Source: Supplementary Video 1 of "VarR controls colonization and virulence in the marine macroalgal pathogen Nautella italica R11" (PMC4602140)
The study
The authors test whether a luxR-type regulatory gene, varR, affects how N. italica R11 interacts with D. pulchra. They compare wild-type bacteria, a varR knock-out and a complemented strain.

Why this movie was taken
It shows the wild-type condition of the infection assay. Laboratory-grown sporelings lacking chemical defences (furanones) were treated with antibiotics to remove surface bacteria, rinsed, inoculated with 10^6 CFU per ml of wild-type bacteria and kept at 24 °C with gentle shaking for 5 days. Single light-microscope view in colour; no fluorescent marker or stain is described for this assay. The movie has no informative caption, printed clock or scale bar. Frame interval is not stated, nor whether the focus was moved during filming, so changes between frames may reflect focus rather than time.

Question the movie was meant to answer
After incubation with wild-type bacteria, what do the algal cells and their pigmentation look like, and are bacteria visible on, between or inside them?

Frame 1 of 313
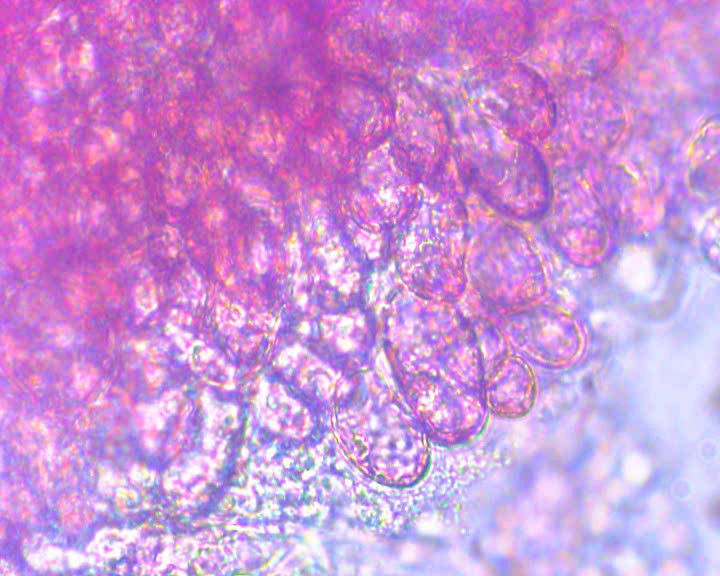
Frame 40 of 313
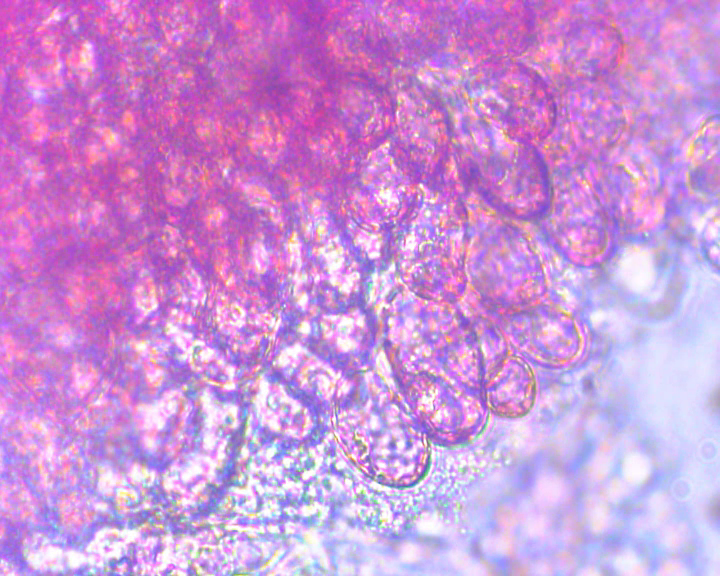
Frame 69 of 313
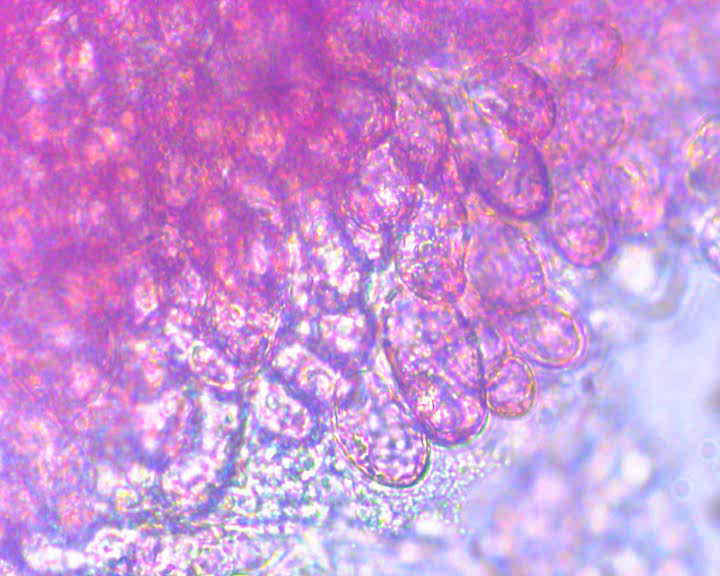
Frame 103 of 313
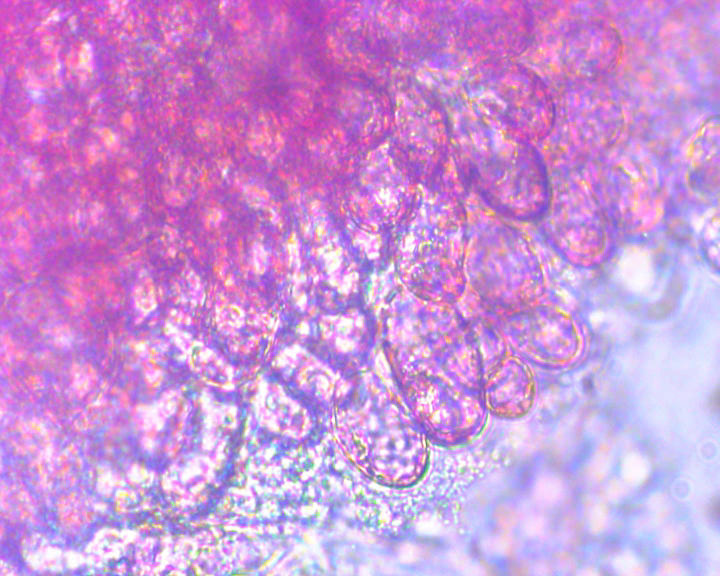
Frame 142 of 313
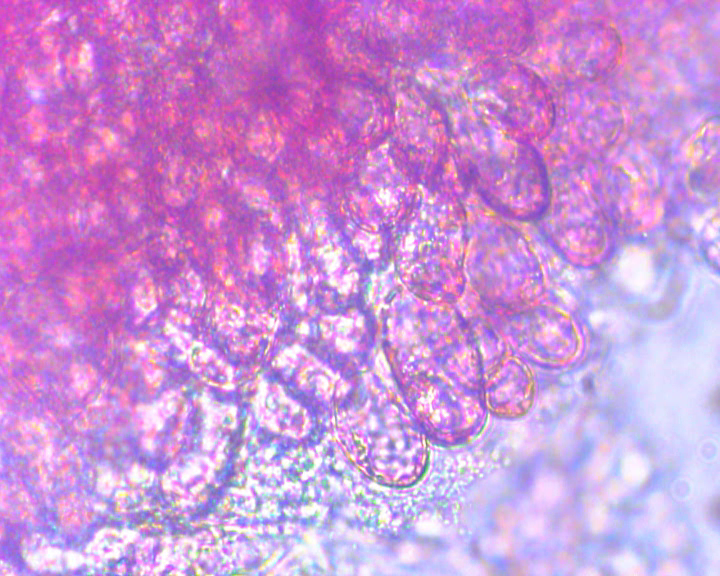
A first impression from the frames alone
Mobile intracellular grains occur in selected cells, and the cell touching the particle crowd is not one of them. Frames: bright grains keep rearranging within several separate wall outlines for the whole movie, while the ovoid cell against the particle crowd keeps its coarse inclusions in place. Knowledge: R11 is reported inside furanone-depleted D. pulchra cells (PMC3230580), and micrometre-sized fragments also jostle thermally in thin fluid. Inference: if the grains are bacteria, entry did not simply follow the nearest surface crowd and may use local breaches or susceptible cell states. If they are organelle fragments, starch or vacuolar bodies, the pattern marks which cells have fluid compartments. Confident about the motion, unsure of its cause.

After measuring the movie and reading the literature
Grains jiggle inside some infected seaweed cells
Tiny grains jiggle inside about half of the scored cells of this infected red seaweed, which the authors and an earlier paper already read as invading bacteria, but the idea that a cell beside the bacterial crowd is spared holds only for that cell's centre and is not shown as a rule.

The tests that would settle this cannot be run here: no bacterial label, focal stack or uninoculated control exists among these movies. What the grains are therefore stays open.

The movie shows the edge of a Delisea pulchra sporeling after five days with wild-type Nautella italica. The first reader saw grains moving in several algal cells but not in the ovoid cell against the outside particle crowd, and inferred that entry might not follow the nearest bacteria.

The motion is real. With drift, jitter and focus change regressed out, 6 of 10 scored cells exceed a low threshold in both halves of the movie, and 3 of 10 exceed a stricter one; sharp small marginal cells and the crowd score zero. One grain in the elongated cell is visible as a wandering line. Mean squared displacements grow at most about in proportion to time or level off, as expected for passive motion in confined fluid. That neither identifies nor excludes bacteria.

The contrast is half right. The ovoid's central inclusions stay put, and a paste-in test through the same measure shows that grains like the pale cell's would have been detected there at 40% strength. But its left-wall strip exceeds threshold over 52-61% of its area, and the ovoid is itself one of the six cells. Some of that strip signal may be residual focus change.

Does contact with the crowd predict stillness elsewhere? In the complemented-strain movie, 4 of 7 contacting cells and 10 of 12 others pass the stricter threshold. This leans the reader's way, but such a difference arises easily by chance (p about 0.30), and outlines and contact were judged by eye, not blind. In the knock-out movie 0 of 6 areas pass it, though 2 of 6 pass the lower one. That fits the authors' account of invasion, but one field per strain cannot separate bacteria from granules freed in damaged cells.

The core was already in print. Figure 1A is this field, with the invasion arrow on the same pale cell and the biofilm arrow on the crowd. PMC3230580 scored invasion by bacteria moving within the algal cell and published a video saying so. Only the per-cell scores and the contact count are left as new, and they establish no rule.

Conclusion: motion confirmed and known; sparing of crowd-side cells not established; cause untested. Most likely these are passively moving bodies, bacteria or host granules, in cells that differ in damage and fluid space.

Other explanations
1. R11 inside cells, with entry independent of the nearest crowd (about 10%; at least some grains being bacteria, about 50%). For: the paper's invasion arrow is on the pale cell; motion within cells is the earlier paper's criterion for invasion; Video3 counts lean towards fewer mobile crowd-contacting cells (4 of 7 against 10 of 12). Against: that difference is not significant; the ovoid's wall strip scores high; 4 of 7 contacting cells are mobile; no swimming runs.
2. Host granules only (about 40%). For: diffusive motion; weak motion in 2 of 6 knock-out areas where the authors report no invasion. Against: near absence elsewhere in the knock-out.
3. Focus, drift or compression artefact (below 3% for pale and elongated cells; about 25% for the ovoid strip). Against: regression leaves the spots, sharp neighbours score 0.000, both halves agree, one grain is directly visible as a wandering line. For the strip: weak kymograph.
4. Grains above or below the cells (about 15%). One focal plane cannot exclude it; confinement to outlines argues against it.
5. Detection bias (about 60% that it contributes): blurred, pigmented deep tissue cannot be scored. It does not explain the sharp, still ovoid centre.

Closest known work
Nearest: PMC3230580 (opened, passages read): invasion by R11 in D. pulchra 'assessed by observing bacteria moving around within the confines of the algal cell'; Video S1 legend 'Note the motile cells inside the algal cells'. Same host, strain, phenomenon and criterion. Left as new: only a per-cell motion score and a crowd-contact count, neither of which establishes a rule.
PMC4602140 (source, opened): same field, invasion arrow on the same cell.
PMC5489592 and PMC4904034 (opened, passages only): R11 exoproteome and effect on a microalga; no per-cell map in the passages returned.
PMC3196581 (abstract opening only): bacteria within Bryopsis shown by FISH; other host, labelled.
Case et al. 2011, the original infection study, was not found in the search and not read.

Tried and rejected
Raw temporal SD (walls light up with drift); windowed correlation (empty background decorrelates most); simple high-pass map (ovoid walls remain), replaced by local regression. Single-grain tracking in the ovoid strip (tracker hops). First paste-in test used the simple map; repeated through the regression measure. Weak point of the Video3 count: ellipses are hand drawn, some tilted wrongly (for example x310,y160), crowd contact was judged by eye, and I had already seen the motion map when I assigned it, so the count is not blind. Swimming runs were looked for and not found, but frame rate is unknown. Searches for cell-to-cell differences in invasion and for granule motion in dying red algal cells gave nothing closer.

